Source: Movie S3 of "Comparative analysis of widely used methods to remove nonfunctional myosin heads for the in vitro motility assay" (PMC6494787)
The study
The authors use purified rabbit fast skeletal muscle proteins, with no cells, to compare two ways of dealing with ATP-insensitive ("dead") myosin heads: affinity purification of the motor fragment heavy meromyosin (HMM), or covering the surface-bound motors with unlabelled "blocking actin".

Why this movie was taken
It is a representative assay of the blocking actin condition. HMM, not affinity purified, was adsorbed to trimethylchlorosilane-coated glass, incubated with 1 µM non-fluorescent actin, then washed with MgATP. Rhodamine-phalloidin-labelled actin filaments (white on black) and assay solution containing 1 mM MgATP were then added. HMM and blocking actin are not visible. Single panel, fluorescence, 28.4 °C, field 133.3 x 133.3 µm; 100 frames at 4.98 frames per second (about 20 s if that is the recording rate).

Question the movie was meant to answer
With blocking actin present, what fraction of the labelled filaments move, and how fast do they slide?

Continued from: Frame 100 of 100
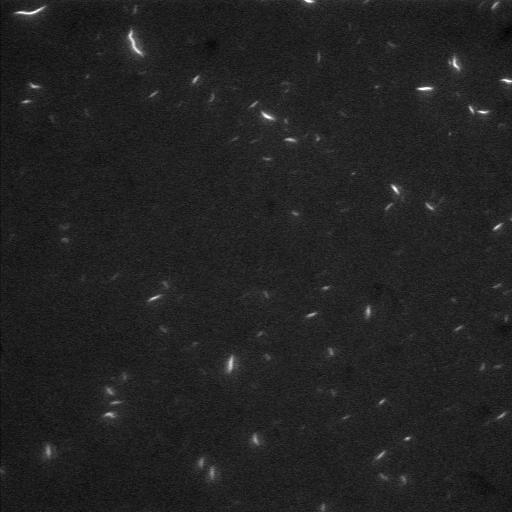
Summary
Surface-bound HMM heads hydrolyse ATP and take turns pulling labelled actin. Each filament's polarity sets its direction, and its rear follows where its front has been guided. By 0.6 s most filaments, short and long, slide along their own axes in many directions at about 10 µm/s. Filaments cross, form brief Ys and Vs, and usually separate without slowing.

Hindrance is local and mostly temporary. Longer filaments fold, coil or circle as their rears are driven forward, then reopen and leave (about 3 to 6 s, and again near 17 s). At about 14 s the longest filament reverses course, probably because its leading tip swung round. Short filaments behave differently: several slide in, stop as compact spots for about 1–6 s, then slide off again. One folded filament breaks at about 8 s; the piece left behind is held for about 2.5 s and then slides away. A few faint specks hardly move throughout. Speed is undiminished at about 20 s, so ATP depletion or ADP build-up does not visibly slow the heads.

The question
The movie answers this well, though the faintest objects remain hard to classify. About 95% of detected filaments move at any time; the rest are faint specks and short filaments held for seconds. The median sliding speed is 9.8–10.1 µm/s in every 2 s of the movie, with most filaments at about 9–10.5 µm/s and brief dips to about 6–8 µm/s during buckling. These values assume that 4.98 frames per second is the recording rate. Frames 1–4 and 49–60 show the speed best, and frames 96–100 show that it persists. Frames 22–30 show why folded filaments should not be counted as stopped. This movie has no unblocked control, but in the same paper's unblocked assay (Movie S1, identified from file order) the same measure finds about two thirds of filaments stationary. That supports effective blocking, although one movie per condition is compared.

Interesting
First, filaments coil or circle and recover (frames 14–19, 22–35, 83–90). Some sweep round loops about 2 µm across while making no net progress. Heads may drive the rear while the front is briefly pinned, or the front may simply turn back. The recovery is certain; the cause is not. Labelling one filament end and varying the dead-head fraction would separate these.

Second, short filaments are caught and released (frames 3–34, 16–31, 58–80, 83–97; one still held from frame 88). A single exposed dead head could hold a filament that has few active heads to pull it free. I am sure of the stops and restarts, but unsure of the dead heads; a bare or sticky surface patch is possible. Measuring hold times against filament length and dead-head fraction would test this. A filament also crosses a fixed speck at full speed (frames 72–83), so not every fixed object adds visible drag.

Third, one filament breaks at a tight fold (frames 36–43). The pieces together carry the signal of the whole, so I am confident of the break; the dead-head grip is a guess. Short and long filaments otherwise slide at similar speeds. Short ones look about 2–3 µm long partly because they move about 2 µm during each exposure; many are probably 1 µm or less. Shorter exposures and added dead heads would show how length, holding and breakage are linked.

